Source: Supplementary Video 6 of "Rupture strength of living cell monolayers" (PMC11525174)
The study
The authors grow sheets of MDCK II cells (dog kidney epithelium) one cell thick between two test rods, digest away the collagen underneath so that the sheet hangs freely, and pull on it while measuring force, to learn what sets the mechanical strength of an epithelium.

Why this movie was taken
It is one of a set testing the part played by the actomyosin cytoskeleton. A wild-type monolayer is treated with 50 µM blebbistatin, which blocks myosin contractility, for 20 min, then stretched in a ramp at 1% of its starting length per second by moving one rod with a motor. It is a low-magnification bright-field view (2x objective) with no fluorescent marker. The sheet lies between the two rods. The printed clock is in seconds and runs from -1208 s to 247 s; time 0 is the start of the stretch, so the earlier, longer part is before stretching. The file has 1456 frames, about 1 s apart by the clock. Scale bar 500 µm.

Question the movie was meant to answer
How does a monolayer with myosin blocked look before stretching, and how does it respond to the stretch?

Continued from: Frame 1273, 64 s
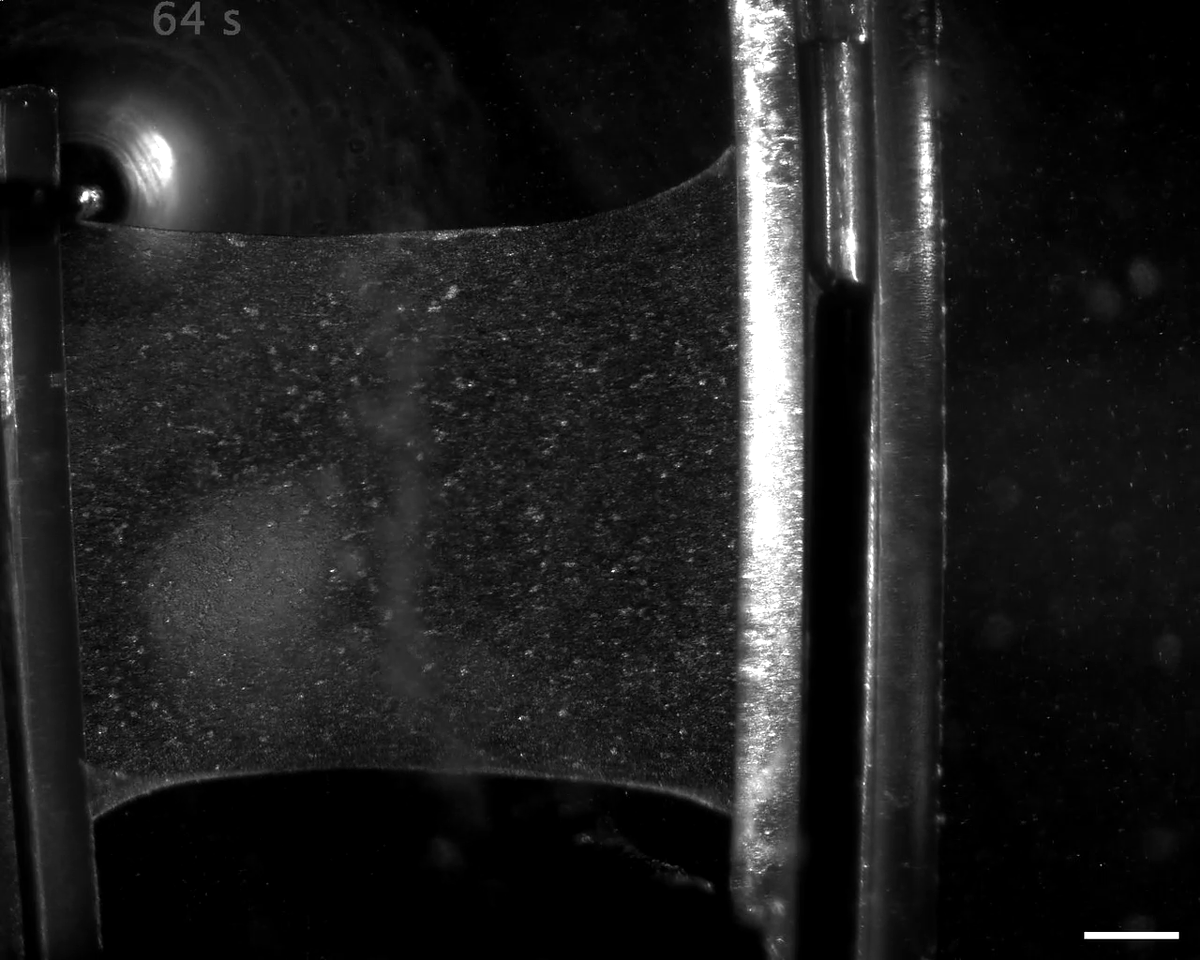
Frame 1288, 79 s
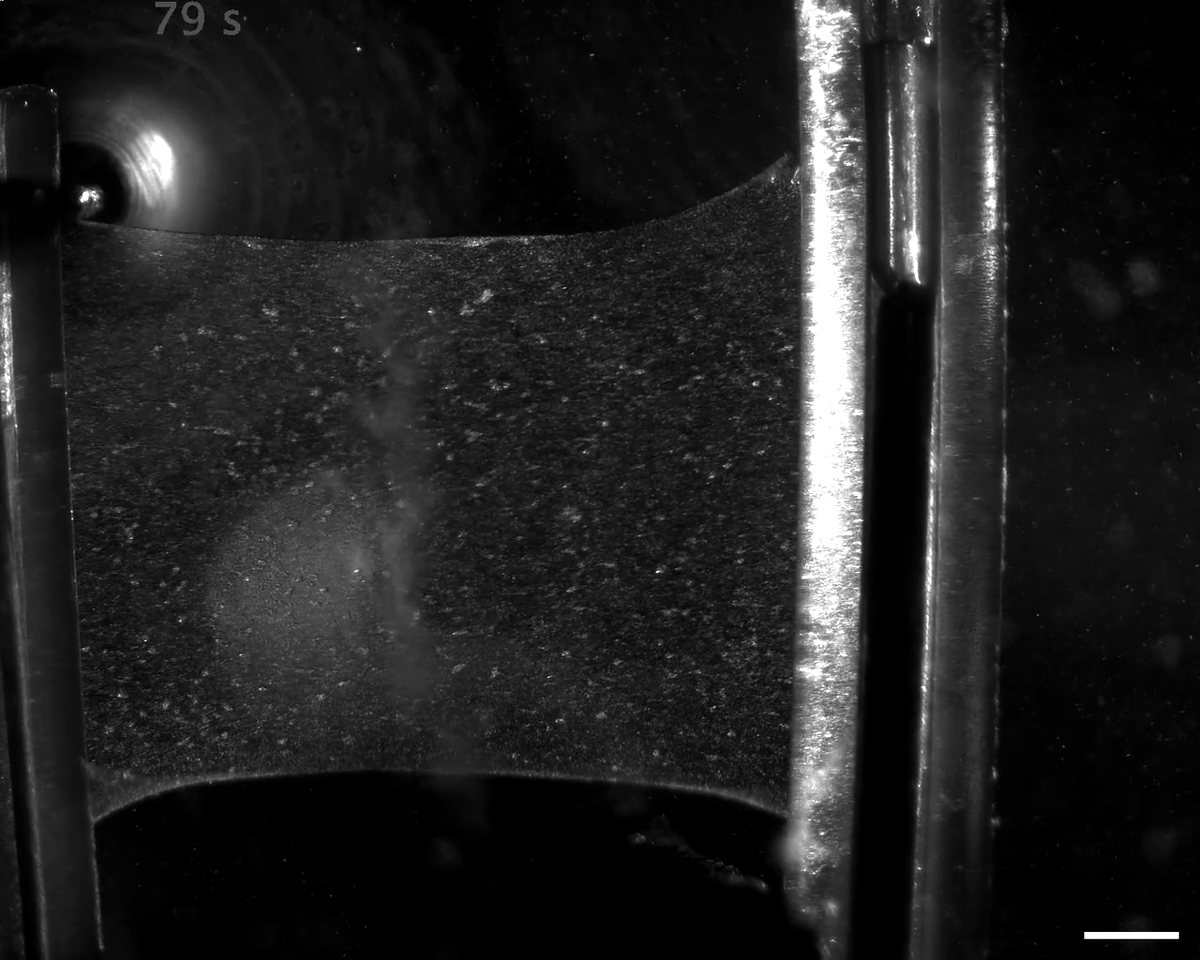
The blebbistatin-treated monolayer keeps stretching as one continuous sheet, but its attachment is probably starting to give at one corner. The rods separate from about 3.6 to 3.95 mm, taking strain to roughly 76%. The bright cluster stays at nearly the same fraction of that distance, so cells on either side still lengthen about proportionately and no opening appears between them.

The waist has stopped widening measurably, so continued extension probably comes from further cell thinning rather than lateral narrowing, though thickness is not visible.

Where the upper free margin meets the moving rod, the tissue tip shifts about 50 µm along the rod toward the sheet's middle, and small bright specks appear there from about 73 s and persist. Stress should concentrate at this corner, so cells may be peeling or their contacts failing there. Local deformation without detachment remains possible at this resolution. Elsewhere, junctions and the passive cytoskeleton still carry the load.

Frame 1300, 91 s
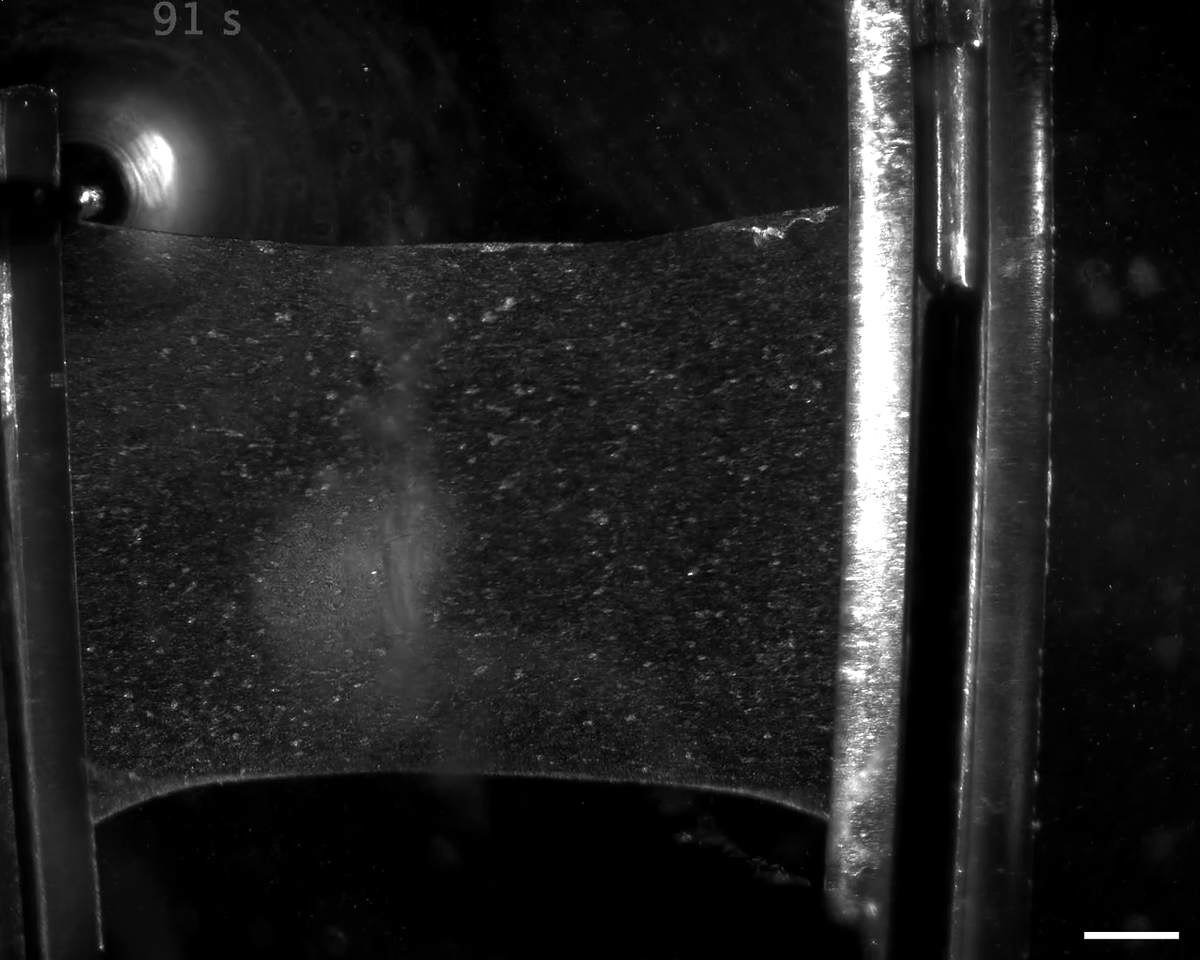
The monolayer has begun to fail at the corner flagged earlier, where its upper free margin meets the moving rod. Between 79 and 85 s the tip creeps roughly 75 µm further along the rod, then between 85 and 88 s it jumps about 200 µm and largely halts. This confirms detachment rather than local deformation. A bright, crumpled strip of freed tissue recoils along the margin, then flops onto the sheet. With myosin probably blocked, this fast recoil most likely releases elastic tension stored in stretched actin, keratin and junctions rather than active contraction. Whether cells let go of the rod or of one another is unresolved.

The upper margin now straightens, sinking about 30 µm at the waist as tension redistributes. Elsewhere the sheet holds to roughly 90% strain: the bright cluster keeps nearly its fractional position and no hole opens. The pause in the tear suggests that neighbouring cells can, for now, take up the shed load.

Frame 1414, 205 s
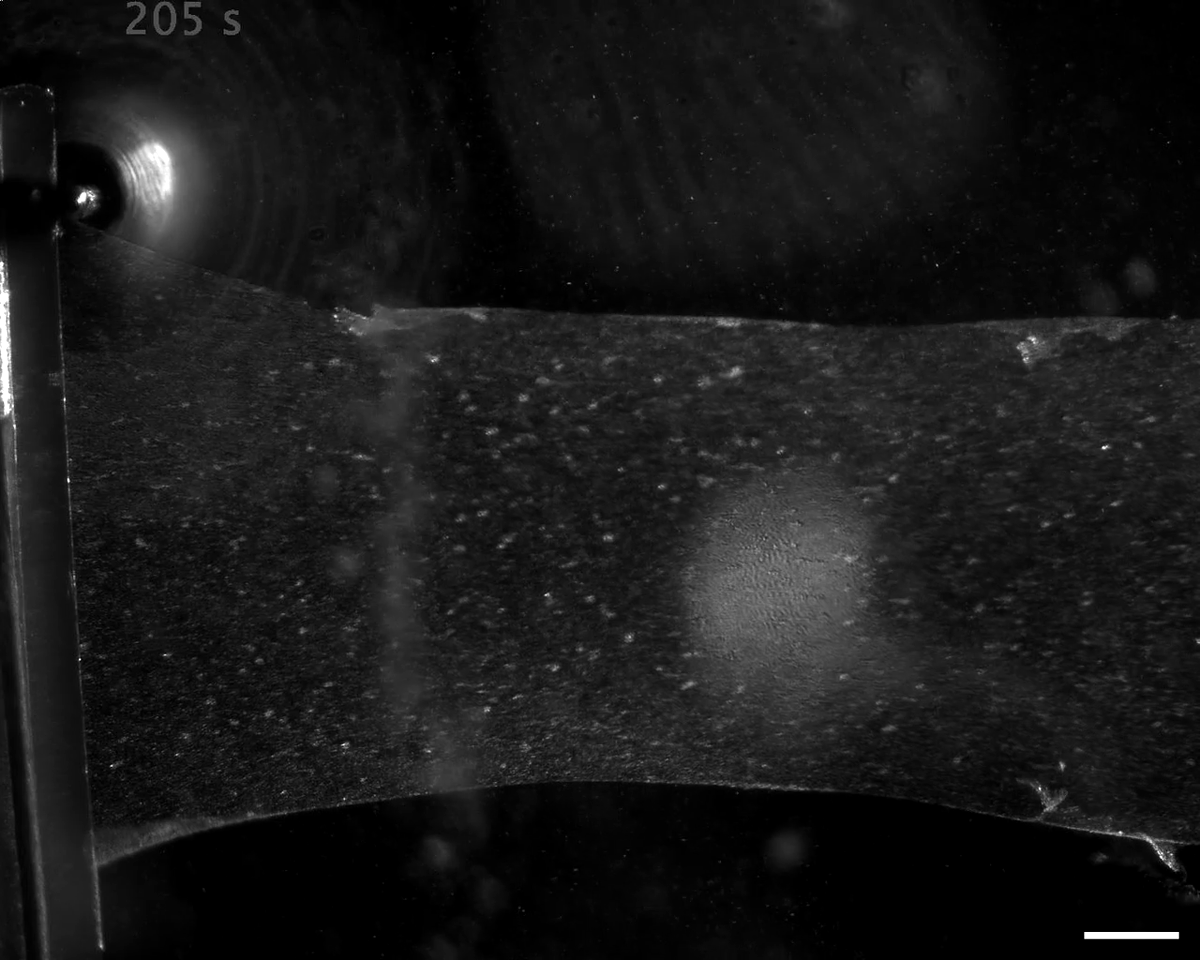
The blebbistatin-treated monolayer keeps carrying the pull, but its attached width is being lost from the edges. The rods reach about 5.9 mm apart by 166 s, roughly 160% strain at mid-sheet and 170% near the upper margin, because the moving rod has swung. That rod then leaves view, yet cells keep advancing with it to 205 s, when the imposed strain should be near 200%. That implies load still passes through the sheet, and no hole opens in the visible interior.

At the upper corner on the moving rod, the tissue tip creeps a few hundred micrometres by 166 s. At that rod's lower corner a flap recoils by 127 s, and around 184 s the corner comes away from the rod, leaving a gap and a trailing strand. The upper margin itself gives way by 175 s, about 0.7 mm from the fixed rod: a small flap recoils along it, holds for some 25 s, then lengthens abruptly between 202 and 205 s. This break lies in tissue, not at an attachment, so cells or their junctions failed there.

The waist narrows by about 12%, almost entirely from above. Edge cells probably fail first because stress concentrates there and the upper side is strained most. The movie cannot identify what carries the load inside.

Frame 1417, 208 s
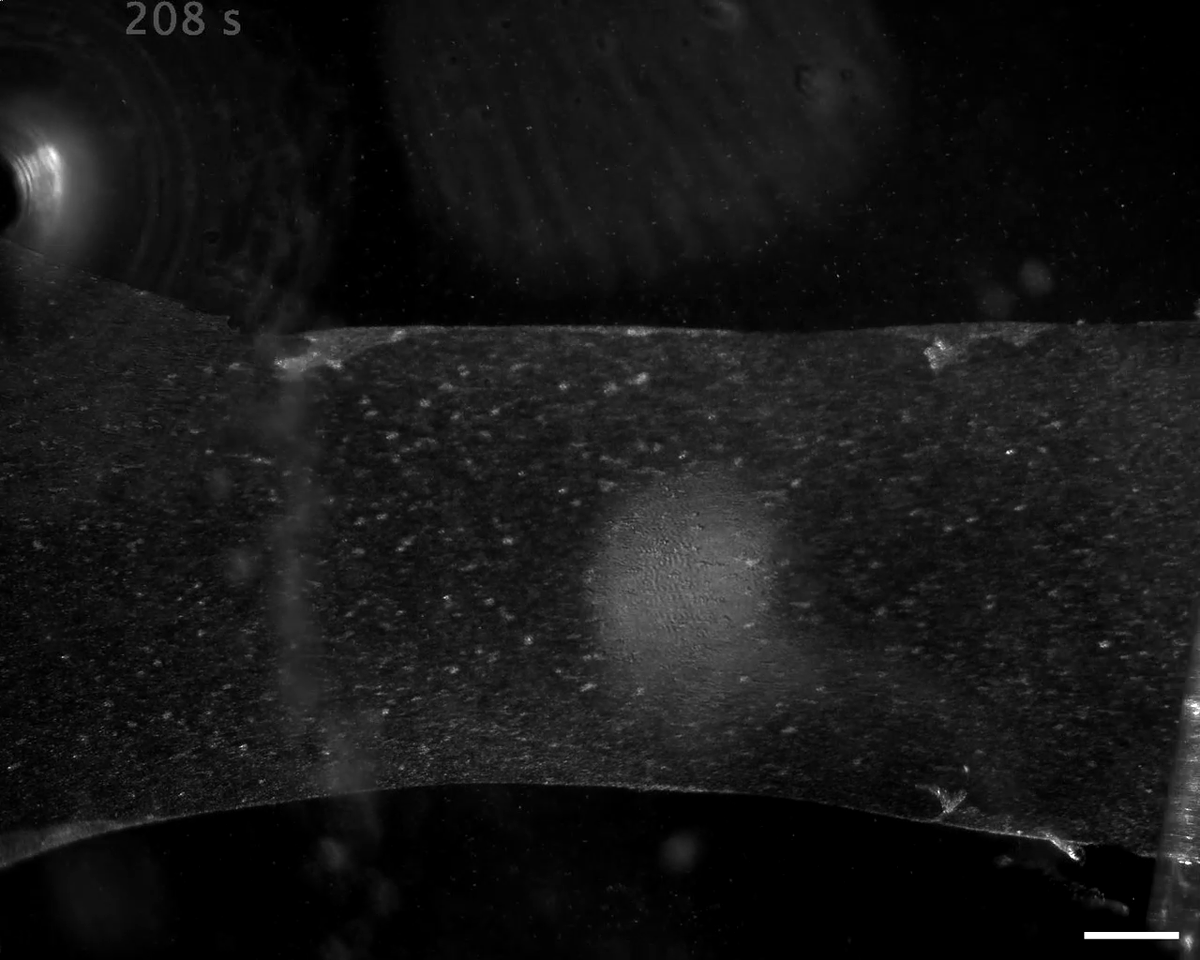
The blebbistatin-treated monolayer still bridges both rods, but the tear in its upper margin has grown. The field of view was moved along the sheet, bringing the lower part of the moving rod back into view with cells still joined to much of its edge. That directly supports the earlier inference that load still reaches it. The rods are roughly 6.3 mm apart along that lower part, where strain is near 175%; at mid-sheet it should be near 200%. Interior landmarks keep separating by about 1% over these 3 s with no hole between them.

The notch lies about 1.5 mm from the fixed rod, roughly a quarter of the way along the sheet, so it is running through tissue rather than peeling from the rod. It advances roughly 200 µm toward the sheet's middle and deepens by about 150 µm. Its freed flap lengthens and folds onto the sheet, probably by elastic recoil because active contraction should be blocked. The adjoining margin sinks by up to about 75 µm as tension redistributes. Cells at the notch tip now probably bear concentrated stress. The lower corner at the moving rod stays frayed, with strands trailing beyond the margin.

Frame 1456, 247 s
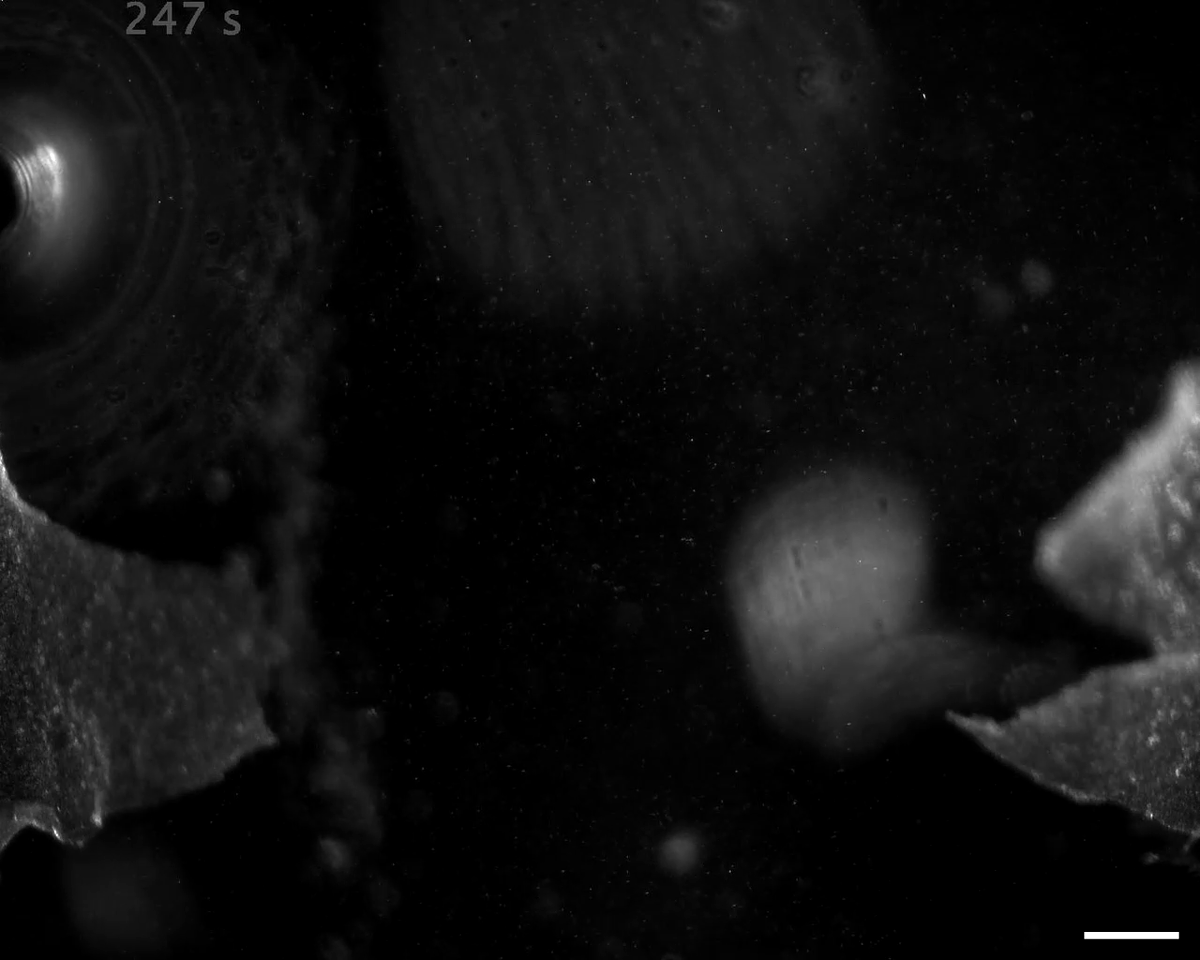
The monolayer ruptures completely. The notch in the upper margin, about a quarter of the way along from the fixed rod, grows into a tear that runs obliquely toward mid-sheet and the lower margin, and no separate interior hole is seen to open ahead of it. The bridging tissue narrows from about 2.4 mm to 1.2 mm by 229 s and 0.5 mm by 241 s, with the tear advancing unevenly, then the two halves are apart by 244 s along a ragged edge.

As the bridge narrows, its cells probably bear rising stress, concentrated at the notch tip, until junctions or cells fail; which one gives way is unresolved. The freed upper strip folds and twists. After rupture both halves spring back, opening a gap of about 2.4 mm by 244 s and over 3 mm by 247 s. Cell specks in the remnants look rounder, consistent with stretched cells shortening. With myosin probably blocked, this is mainly elastic recoil.

Imposed strain at rupture is nominally about 235-240%, although attachment loss makes true tissue strain uncertain. The sheet therefore tolerates large passive extension but fails from a damaged edge; the movie cannot say whether blebbistatin changed its strength.

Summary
This MDCK II sheet hangs between two rods, so cell-cell junctions and the cytoskeletons they couple must carry all load. During blebbistatin treatment (-1208 to -8 s) the sheet stayed whole but relaxed sideways. Both free margins eased outward steadily while the rods stayed still, widening the waist by about 95 µm (3.7%), slowly at first and fastest at the end. Cells moved outward with the margins without visibly changing neighbours. The vehicle-treated sheet (Supplementary Video 7) narrowed by about 2% over the same wait, and another blebbistatin-treated sheet (Supplementary Video 4) widened by nearly 2% in 32 min, so loss of contractile tension is the likely cause. The turnover of the scattering pattern was as strong in the vehicle sheet and says little about the drug.

Stretching lengthened the cells together. By 64 s the sheet had taken about 60% strain, its margins flattening and its waist widening by a tenth. Cells probably thinned, with passive actin, keratin and junctions bearing load. The upper corner at the moving rod began yielding around 73-79 s and tore abruptly at 85-88 s, yet the interior held. The lower corner there frayed by 127 s and came off the rod around 184 s. The upper margin itself broke by 175 s, about 0.7 mm from the fixed rod; that notch ran on through the tissue toward mid-sheet, and the halves parted between 241 and 244 s, recoiling over 3 mm apart.

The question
Largely answered for this sheet. Before stretching, the treated monolayer is continuous and still taut-looking, with a small, steady relaxation of its free margins (-1208, -494, -8 s). Under stretch it deforms smoothly (64 s), begins failing at a rod corner near 75-90% strain (79-91 s), keeps bridging the rods to about 200% (208 s), and ruptures from an edge notch near 235-240% nominal strain (244 s). No interior hole was seen to start the rupture.

The movie shows that cohesion and large extension persist after treatment. It cannot show the degree of myosin inhibition, tension, strain stiffening or any change in strength. The vehicle sheet also widened as it was stretched and was still joined by a thin strand at 400 s, but one sheet of each, with different dimensions, cannot establish a difference in strength.

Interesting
1. The margins ease outward before stretching. Tension in the sheet pulls a margin inward and tension along the edge resists, so flattening suggests that sheet tension falls more than edge tension. Confidence is moderate: both blebbistatin sheets widened and the vehicle sheet narrowed, but numbers are tiny. Track margin curvature with force in drug and vehicle sheets, imaging edge myosin.

2. The first tear jumps, then slows, while the interior keeps stretching; a second notch, inside the tissue, finishes the sheet. Cells near a tear may share load well enough to blunt it, or the first event may be mere peeling from the rod. The moving rod also swings, so the upper side, where both tears start, is strained most. The sequence is clear, the mechanism uncertain. Test with laser-cut notches, junction and keratin markers, and keratin-depleted cells.

3. Freed flaps and ruptured remnants fold and twist. In other MDCK sheets, myosin asymmetry between apical and basal sides drives edge curling; folding here may instead reflect elastic recoil, residual myosin or fluid drag. Confidence is low. Side-view imaging after controlled cuts, across blebbistatin doses, would separate these.

